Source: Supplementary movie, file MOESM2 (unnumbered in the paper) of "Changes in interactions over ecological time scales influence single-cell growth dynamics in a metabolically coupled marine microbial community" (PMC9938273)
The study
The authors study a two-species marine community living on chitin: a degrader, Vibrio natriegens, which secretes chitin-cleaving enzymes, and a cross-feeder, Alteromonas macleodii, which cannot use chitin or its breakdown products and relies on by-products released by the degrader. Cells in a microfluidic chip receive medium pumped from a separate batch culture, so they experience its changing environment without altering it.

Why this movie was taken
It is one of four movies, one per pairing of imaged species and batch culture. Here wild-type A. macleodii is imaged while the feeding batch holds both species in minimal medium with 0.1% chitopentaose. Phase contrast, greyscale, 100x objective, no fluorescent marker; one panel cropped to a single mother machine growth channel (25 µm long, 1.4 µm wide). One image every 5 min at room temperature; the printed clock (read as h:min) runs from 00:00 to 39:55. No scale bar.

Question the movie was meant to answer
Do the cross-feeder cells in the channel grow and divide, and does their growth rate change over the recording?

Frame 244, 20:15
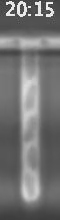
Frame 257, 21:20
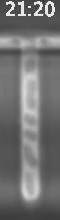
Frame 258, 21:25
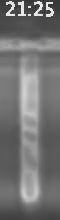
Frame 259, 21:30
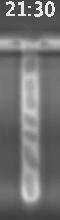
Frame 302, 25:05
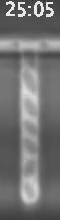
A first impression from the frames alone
In the slow regime, growth appears to track channel occupancy: fastest with three cells, slowest with eight. Seen (from the notes' length estimates): doubling time is about 7-10 h with five to six cells (17:25-23:25), about 4-5 h with three cells after the exodus (26:50-28:45), about 6-8 h with five cells (29:35-32:20), and about 10-14 h with eight cells (38:15-39:55). In the fast regime no such trend shows: one cell and three or four cells both double in about 2-2.5 h. Established: short diffusion time along the channel does not exclude a steady concentration drop, which depends on the balance of uptake and diffusive supply and matters most when substrate is below saturation. The notes' dismissal of crowding on diffusion time alone is therefore too strong. Inference: once by-products (or oxygen) are scarce, cells in the dead-end channel may compete locally, so part of the apparent variation of the tail would be created inside the channel. This would conflict with the assumption that imaged cells do not alter the environment they sense. The batch changes over the same hours, and this is one channel, so the correlation may be chance.

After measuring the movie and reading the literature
Late growth speeds up before the channel empties
In this one channel, slow-growing bacteria sped up while seven cells were still packed inside and before most of them left, at about the hour when one replicate average in the paper's supplement also rises, so crowding is unlikely to be what started the change.

Two tests that would settle the question could not be run: crowded and empty channels at the same hour (one co-culture cross-feeder channel is public), and nutrient levels inside the channel. The cause therefore stays inferred.

The first reader proposed that cells in this dead-end channel compete locally once by-products are scarce, so crowded hours are slow hours. I divided frames by an empty-channel background and segmented the cells. The method recovers the known drop from about 0.3 to 0.08/h at 15-17 h.

The channel does empty at about 25:10-26:50. But the speed-up came first. Six cells at 22:05-23:15 grew at 0.087/h on average; seven cells at 24:05-24:55 grew at 0.155/h, with 6 of 7 by area and 7 of 7 by length above the earlier mean. The deepest cell grew at 0.22/h with 7.2 cells and 0.21/h with 2.8, then at 0.04-0.07/h with five. Omitting the frames after its division leaves 0.16-0.24/h.

Several measurements lean the other way. With three cells the mean area rate was 0.22/h, higher than with seven, though one of the three values rests on three frames. The deepest cell dipped to 0.107/h, wide interval, during the exodus. Length rate falls with occupancy over 23 windows (Spearman -0.50, p=0.016); the mean of area and length does not significantly (-0.25, p=0.24), nor after removing time (p=0.14). Total-area rates show no significant trend at three thresholds. Depth has no effect in 89 cell-windows (p=0.86).

In the paper, Fig. S3 replicate 2 falls at 15-17 h, rises after 23 h, peaks at 26-27 h and falls by 30 h, much as here. That this movie is replicate 2 is inference: the correlation is 0.60, 0.61 and -0.16 at three thresholds, and the movie has an extra rise at 31-32:30. Late rises appear in two of four replicates, so this is not universal. Pooled acetate does not fall between 24 and 36 h, so the medium factor is unknown.

The supplement already considers channel gradients: clear for the degrader (R=0.49), nearly none for the cross-feeder (R=0.01 at 15 h, 0.14 at 30 h), with similar late rates in both channel halves. Nutrient shielding was modelled earlier for E. coli (PMC5938360). What is left is a weak added local effect, possible but not shown. The reported ordering is best read as timing: one channel emptied during a late rise that the paper plots.

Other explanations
1. Local depletion by occupants as the main cause (about 10%); as an added effect not excluded. For: three-cell mean area 0.22 vs seven-cell 0.155/h; length-rate correlation -0.50, p=0.016; S8 slopes R=0.071 at 20 h and 0.14 at 30 h. Against: acceleration at the highest occupancy, deepest cell equal at 7 and 3 cells, slowest with 5, no depth effect in 89 cell-windows. Missing test: matched channels.
2. Measurement noise produces the exact ordering (about 60%, compatible with the lead explanation). For: rates and correlation signs change with threshold; area and length differ at 27:50-28:45 (0.07-0.08 vs 0.15-0.19/h). Against: the 24-27 h rise is in area, length and divisions.
3. Faster growth empties the channel, reversed cause (about 15% as contributor). For: the speed-up precedes the exodus. Against: motility or flow could do the same; not tested.
4. Friction in a packed column (below 3%). Against: 7 cells accelerated while packed.

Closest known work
Nearest: PMC9938273 (source, opened): same cells and device, gradients discussed and tested by position, nearly none for the cross-feeder; occupancy not tested. PMC5938360 (opened, passages): E. coli mother machine, doubling time of the deepest cell rises with channel length, nutrient shielding modelled; rich constant medium. Left as new: only an untested, weak occupancy effect in this species. PMC13059767 and PMC6624017 (abstracts only): nutrient gradients from flow and uptake in other organisms and geometries.

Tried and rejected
Strict lineage-following lost most lineages. One-hour track slopes and total area at three thresholds were noisy; threshold 0.91 gives an implausible 0.48/h at 27:15-28:40. A claim that growth slowed while 2-3 cells remained was dropped because area and length disagree. Following the same undivided cells across the speed-up was coded but the script stopped before printing it, so that matched test is missing.

